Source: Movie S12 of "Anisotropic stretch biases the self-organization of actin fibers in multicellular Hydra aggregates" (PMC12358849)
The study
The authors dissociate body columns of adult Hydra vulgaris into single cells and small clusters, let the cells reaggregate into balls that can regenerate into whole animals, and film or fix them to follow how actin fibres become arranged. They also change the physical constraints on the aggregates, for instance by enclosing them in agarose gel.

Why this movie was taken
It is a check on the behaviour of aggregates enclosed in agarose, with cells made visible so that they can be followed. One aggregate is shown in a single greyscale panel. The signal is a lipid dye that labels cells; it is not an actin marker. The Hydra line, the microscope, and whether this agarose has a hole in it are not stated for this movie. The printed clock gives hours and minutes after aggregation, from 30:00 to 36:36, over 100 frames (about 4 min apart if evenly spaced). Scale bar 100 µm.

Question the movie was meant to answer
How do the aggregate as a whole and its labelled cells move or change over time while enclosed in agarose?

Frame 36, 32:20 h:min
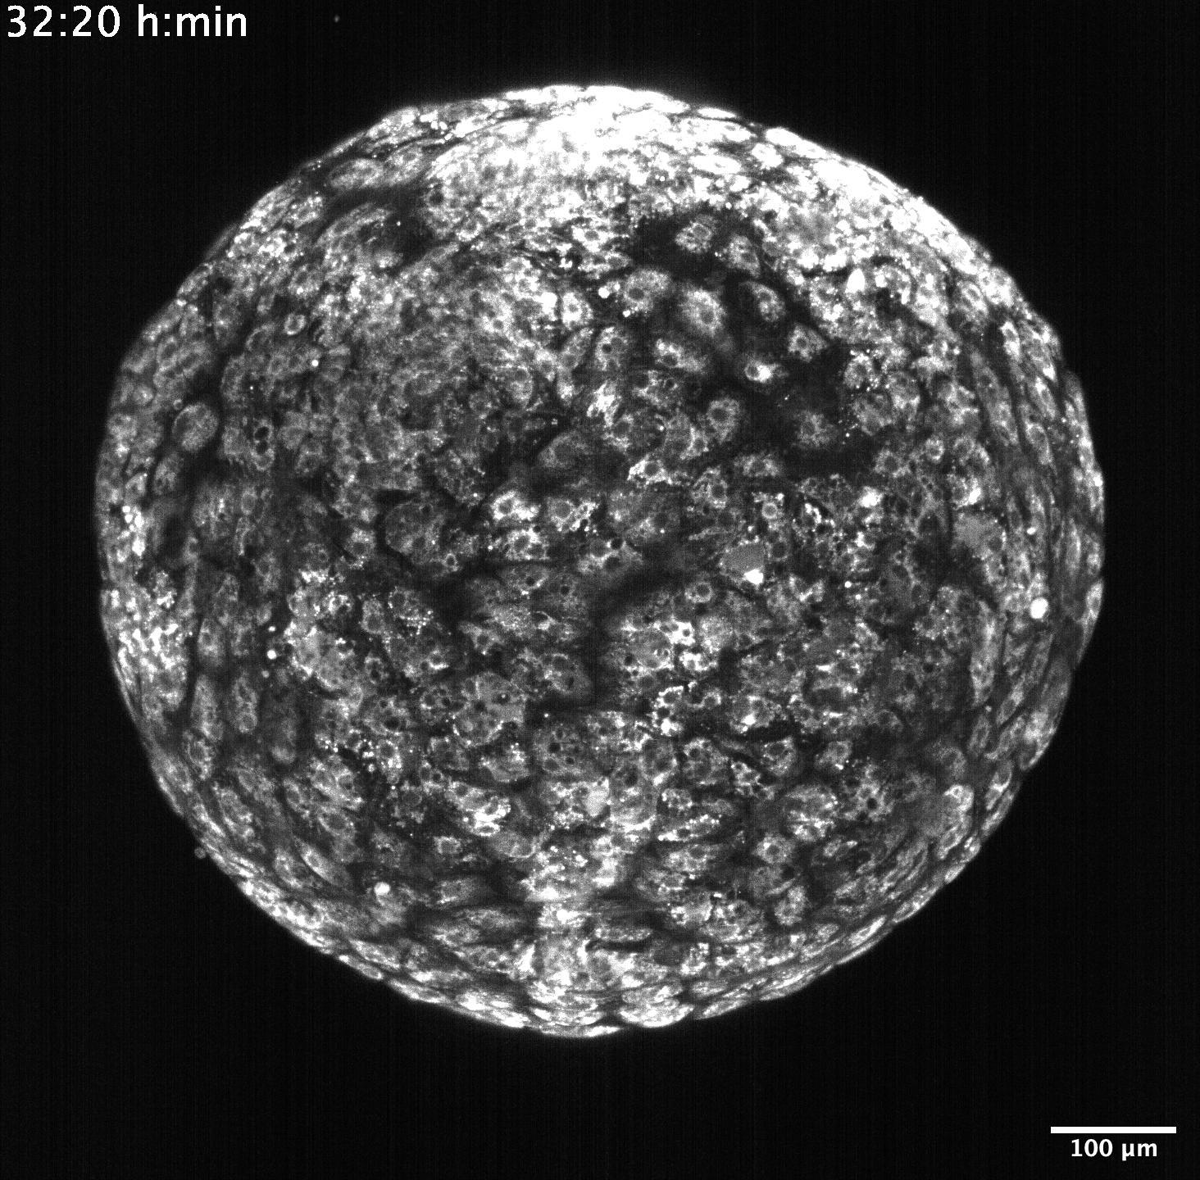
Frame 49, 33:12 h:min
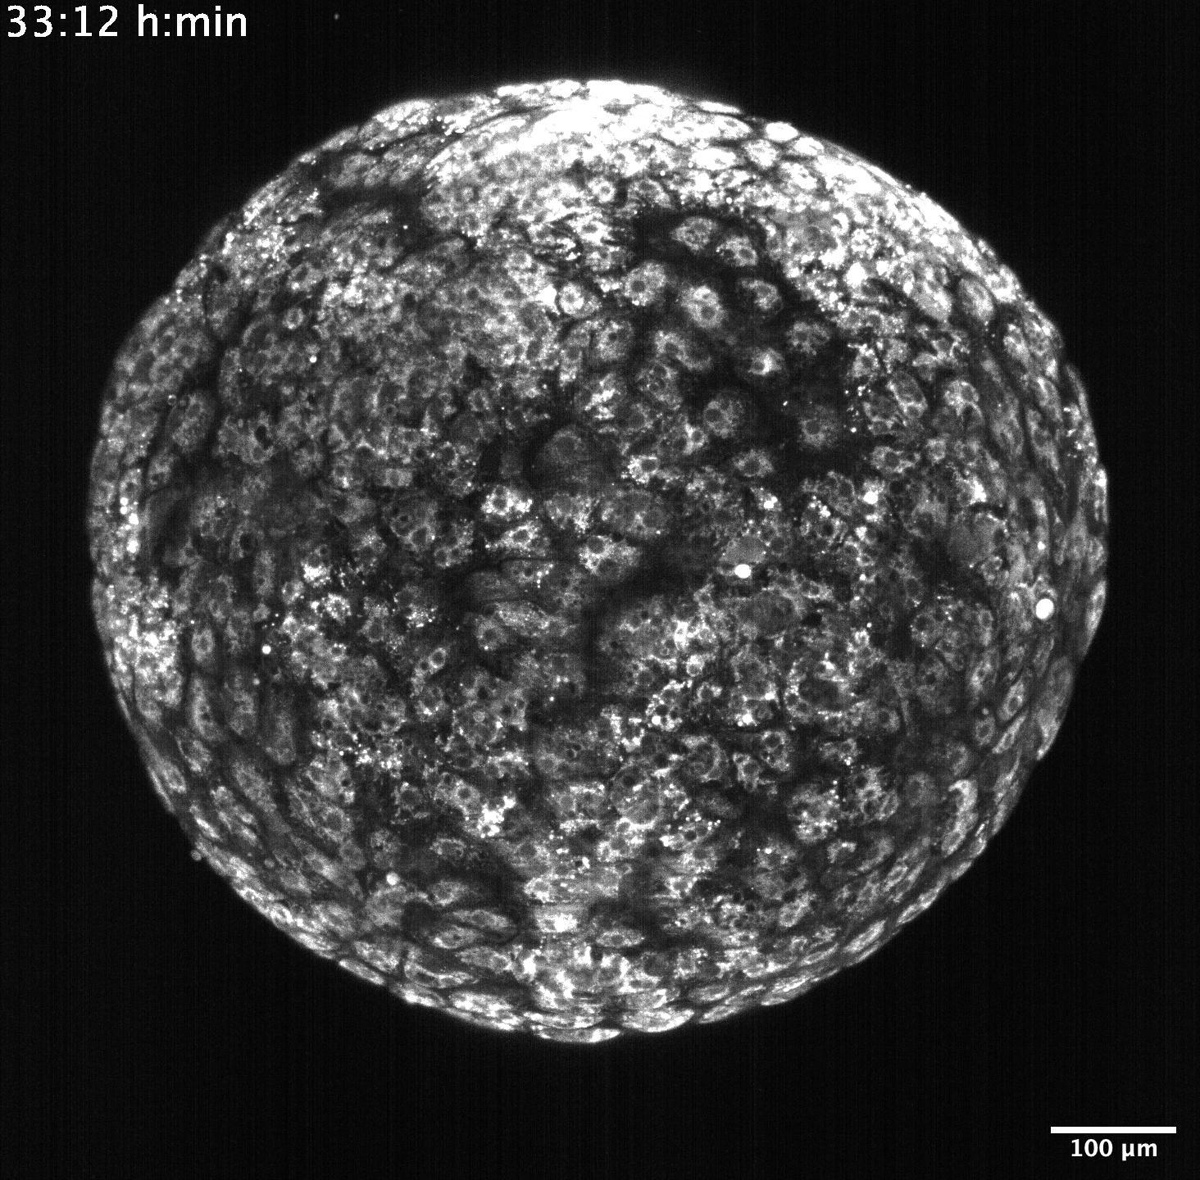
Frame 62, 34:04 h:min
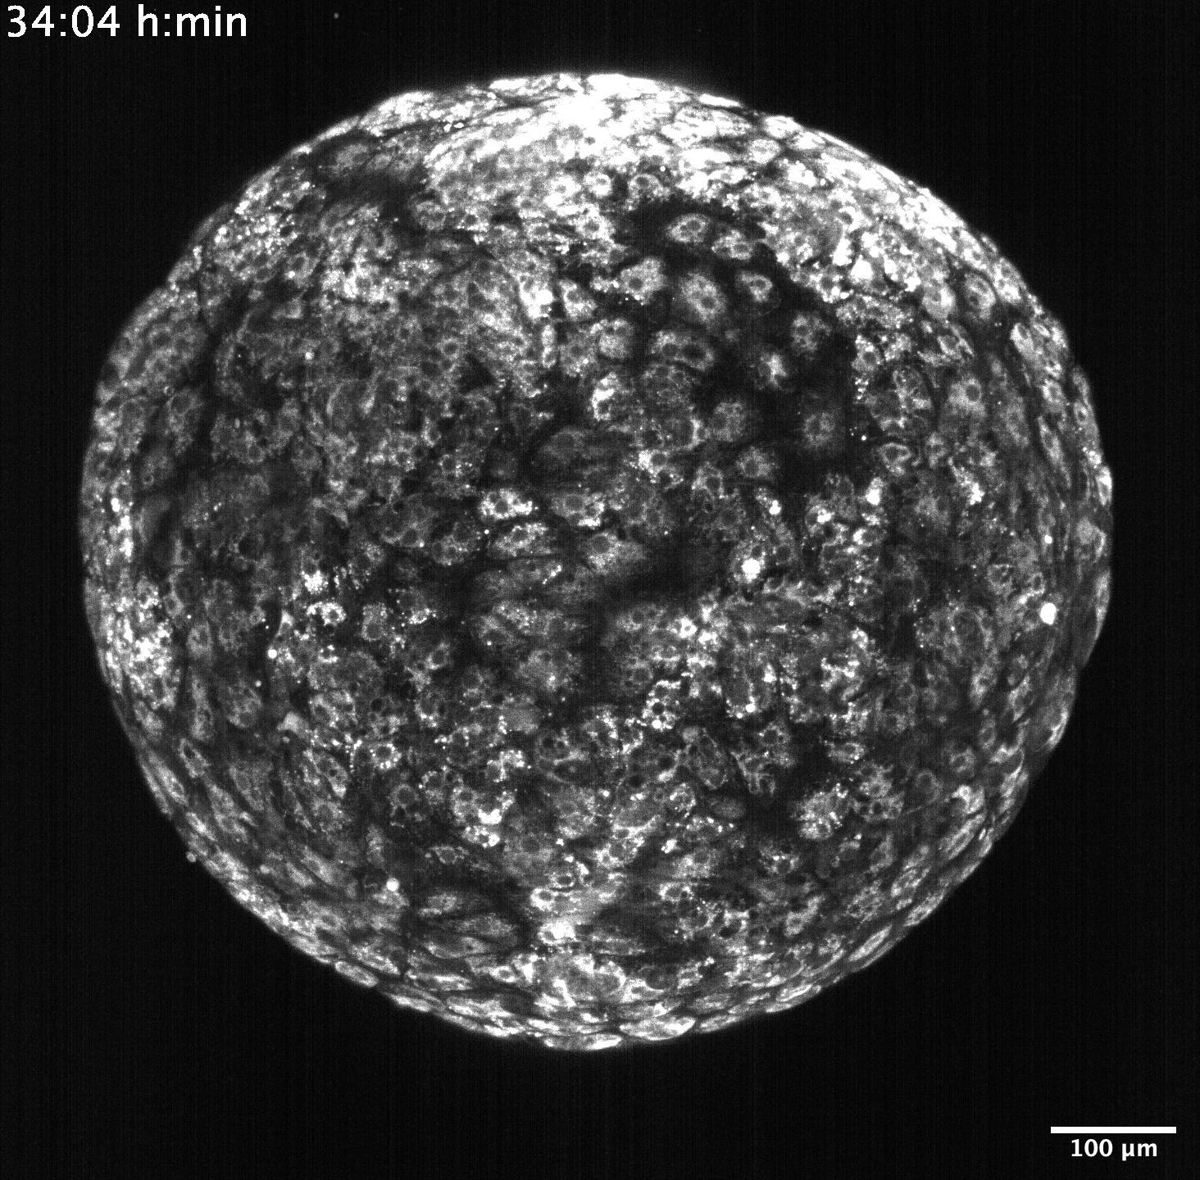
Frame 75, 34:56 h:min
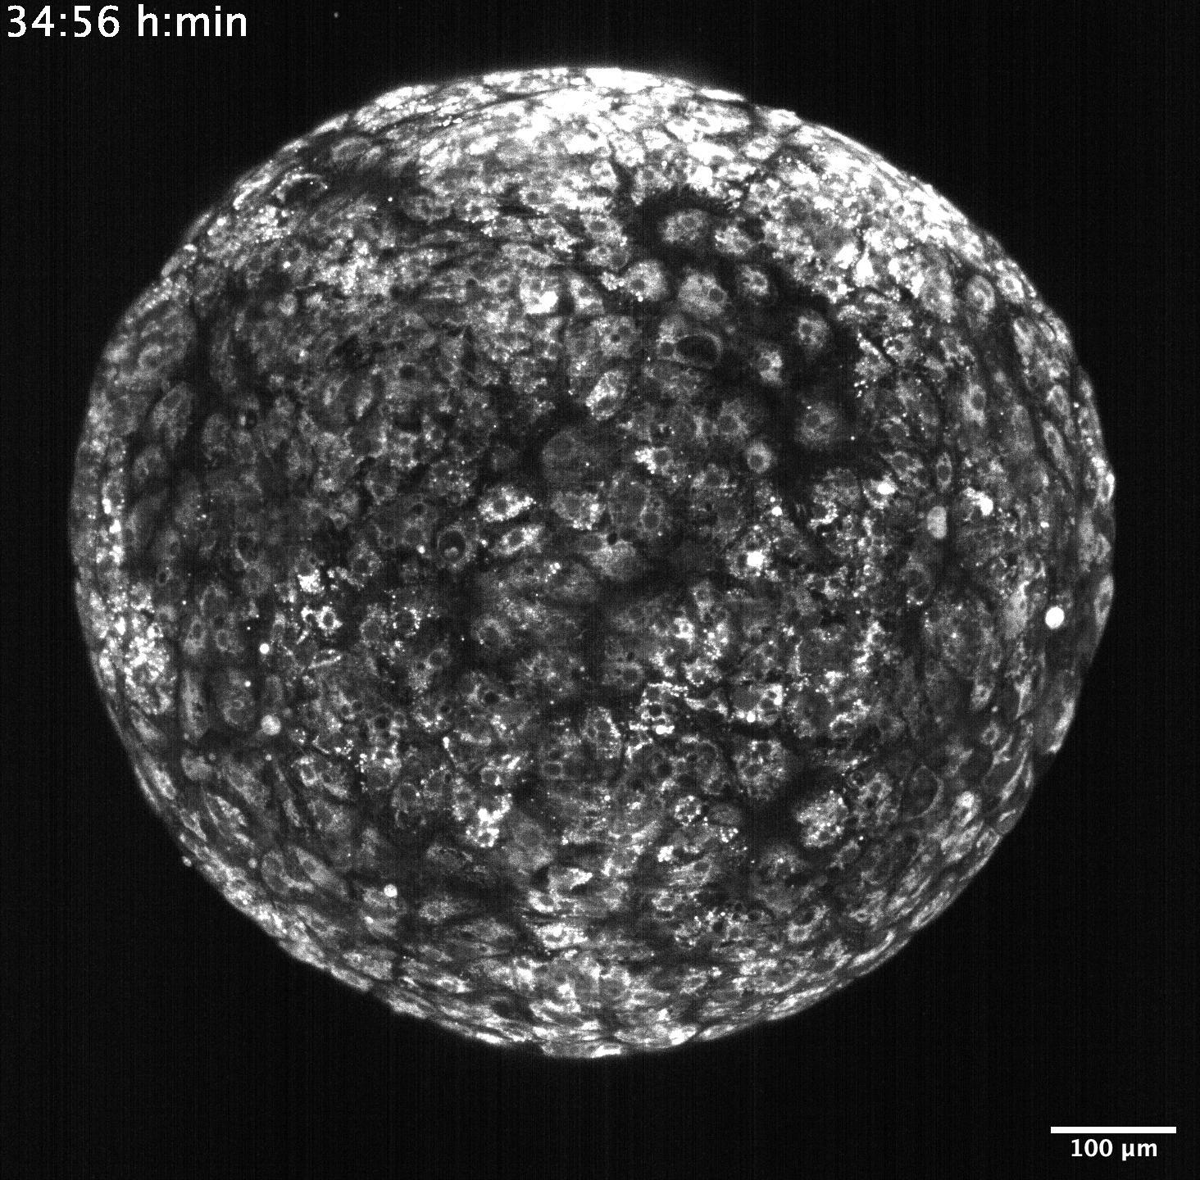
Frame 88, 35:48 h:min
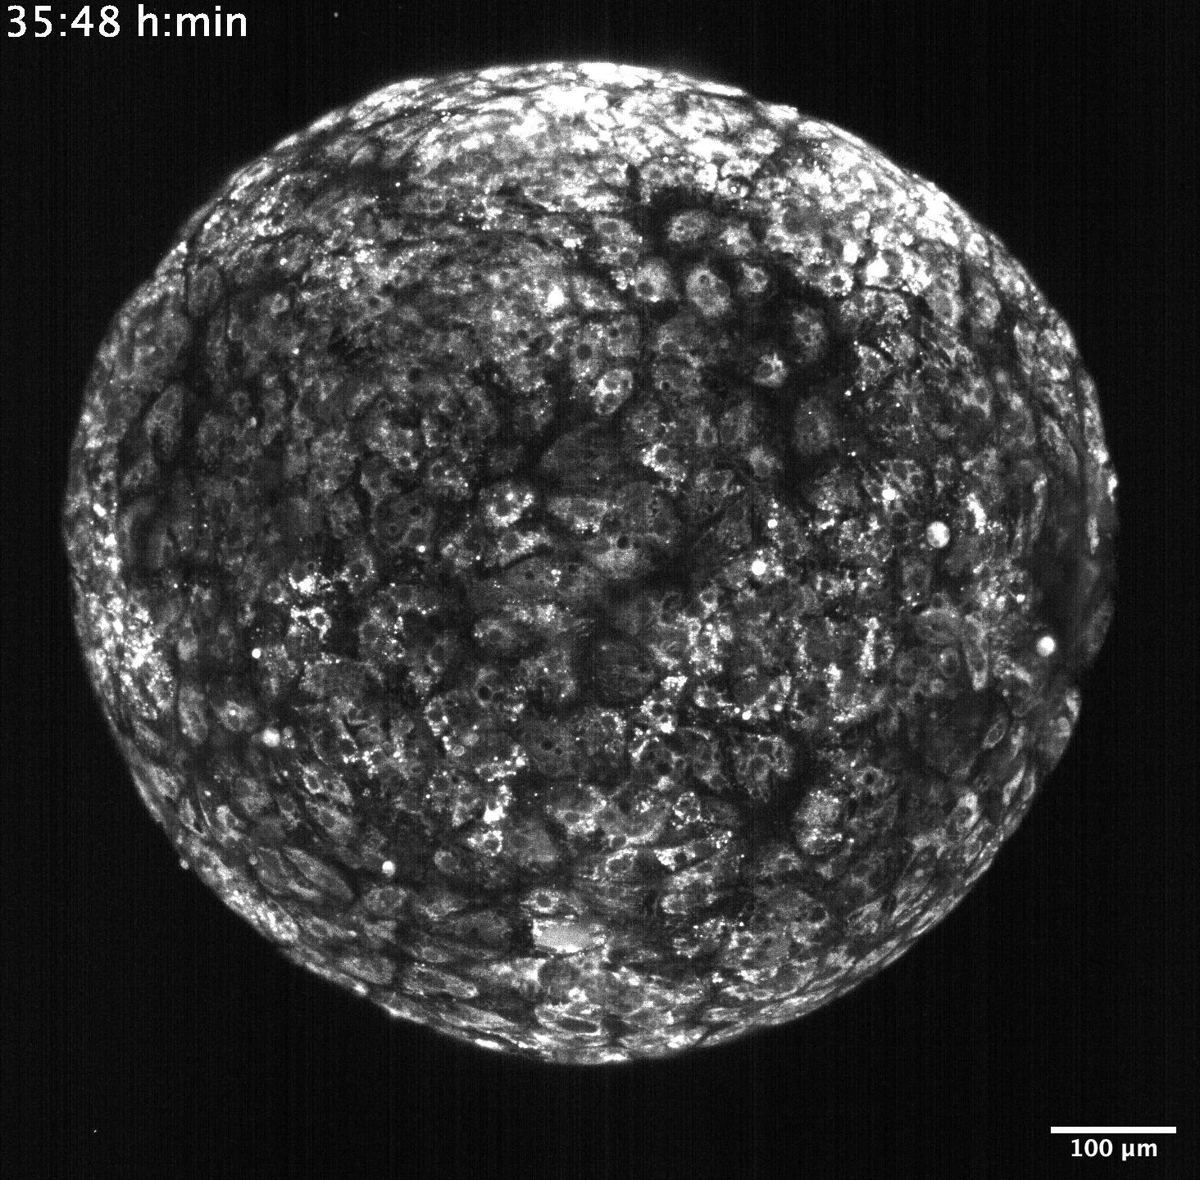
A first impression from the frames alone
The future rupture site lags behind the swelling for hours before it opens. Frames show: from about 32:20 this flank advances less than the rest of the rim. A shallow notch with a smooth dark patch is present there by 35:28-35:48, and the same place becomes the gap from 35:56. Inference: a passively weak spot should bulge outward, so a lagging spot that then tears is more likely stiff, actively contracted or held by the gel. Established: in other Hydra spheres, rupture holes form where muscle contraction concentrates stretch (PMC11925399). Here the site seems to be marked hours earlier by outline alone, in a confined aggregate of mixed cells.

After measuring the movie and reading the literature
Swelling Hydra ball shifts sideways, then tears
In one gel-enclosed Hydra cell ball, the side that later tore moved outward only about half as far as the rest, but much of that lag can be described as the whole ball shifting the other way, and the notch there existed from the start among similar notches that did not tear.

Three tests needed for the claim could not be run: rupture angle against lag in other aggregates, gel movement around the rim, and actin at the site. What follows is one rupture in one aggregate.

A Hydra aggregate swells in agarose for almost six hours, then opens on its right flank and collapses. The first reader saw that flank lag and proposed that outline alone marks the future rupture.

The lag is in the image. From 32:20 to 35:36 the rim advanced 18.6 µm on average but 10.5-12.2 µm on the right flank. It became the slowest region from about 33:24, an hour later than claimed. At 0-15 degrees it survives a threefold change of edge threshold, and a gel speck that hardly moves sideways argues against stage drift.

Seen from the aggregate's centre, however, the flank advanced 16-17 µm and was not slow; the slowest sector, lower left, did not tear. A leftward shift of about 5 µm describes most of the lag. This does not settle the cause: a truly held flank would also push the centre away, and a weak excess lag remains after 34:04. I favour off-centre growth in unevenly yielding gel, but that is inference.

The notch was not new. A cleft at the same angle is visible in the first frame, 4.4 µm deep, while deeper clefts near the top never opened. It reached 7.6 µm at 35:12 and 14 µm at 35:44. A dark area inside it is visible by 35:08 and is largest by 35:44, although its growth is uneven and that rim was always the dimmest. Local thinning is plausible but unproven. Tissue tracking shows low stretch around the rim there and above-typical stretch across it, with other sectors as extreme, so it decides nothing.

The other movies do not help: none of the five opened gave a rupture angle. Two in gel collapse, without a resolved hole, and a lasting notch in one shows no hole at two collapses.

The authors use this movie to show absence of rotation before deflation; the text and figures I read do not plot rupture position, but several supplementary figures were not viewed. The nearest work shows that ruptures in Hydra fragments form at actin foci after focused stretching. What is left as new is the lag before rupture in one confined aggregate. Whether stiffness, contraction or gel explains it cannot be told.

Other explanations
1. Local active contraction or stiff tissue holds the site back and then tears (first reader's reading), about 15%. For: late residual lag; low circumferential strain (+1.7 and -0.5% v mean 4.3%); contraction focuses stretch at rupture sites in fragments (PMC11925399). Against: residual is within sector scatter for 36-85; radial stretch at the site is high rather than low; strain noise is large. Untested: no actin.
2. Firmer or irregular gel on the right holds the flank and also sets where it tears, about 18%. For: ball displaced away from that side; lag in gel-speck frame. Against: nothing measured decides it. Untested: no beads.
3. Stage or gel drift, about 5%. Against: speck is horizontally still after frame 36. One speck only.
4. Threshold or dim-edge artefact, about 5%. For: dimmest rim sector, and 345 deg drops from 12.3 to 4.3 µm as the threshold rises from 20 to 60. Against: 0 and 15 deg are stable at 8.8-11.6 µm.

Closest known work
PMC11925399 (passages opened), nearest: in regenerating Hydra fragments, rupture holes form exclusively at actin foci, recur there, and are preceded by focused stretching of the future hole site while inflation is roughly homogeneous elsewhere. Same: a local site is distinguished before it opens. Different: fragments, actin labelled, stretch rather than outward lag, water or 0.5% soft gel. Left as new: only the fixed-frame lag before rupture in one gel-enclosed aggregate of mixed cells, cause unknown.
PMC8664257 (passages opened): spheroids inflate, rupture past a stretch threshold and deflate; no site prediction in passages read.
PMC12358849 (source, passages opened): inflation and rupture cycles in aggregates.
Wang 2019 and Maroudas-Sacks 2024 (confinement) were seen only as citations in a check and were not opened.

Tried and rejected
Growing dent in shape modes above 2: static pattern, nothing new by eye before about frame 87. Optical-flow strain: recovered mean growth (4.3% v 4.6% radius growth from frame 36 or 37 to the peak) but too noisy by sector; an earlier run returned no output and a later script stopped on a missing module after printing its fits. Stage drift: rejected horizontally. Threshold artefact: rejected for 0-15 deg, not for 345 deg at threshold 60. Notch as a new mark from 32:20: rejected. Replication in S5 and S10: hole not resolved.

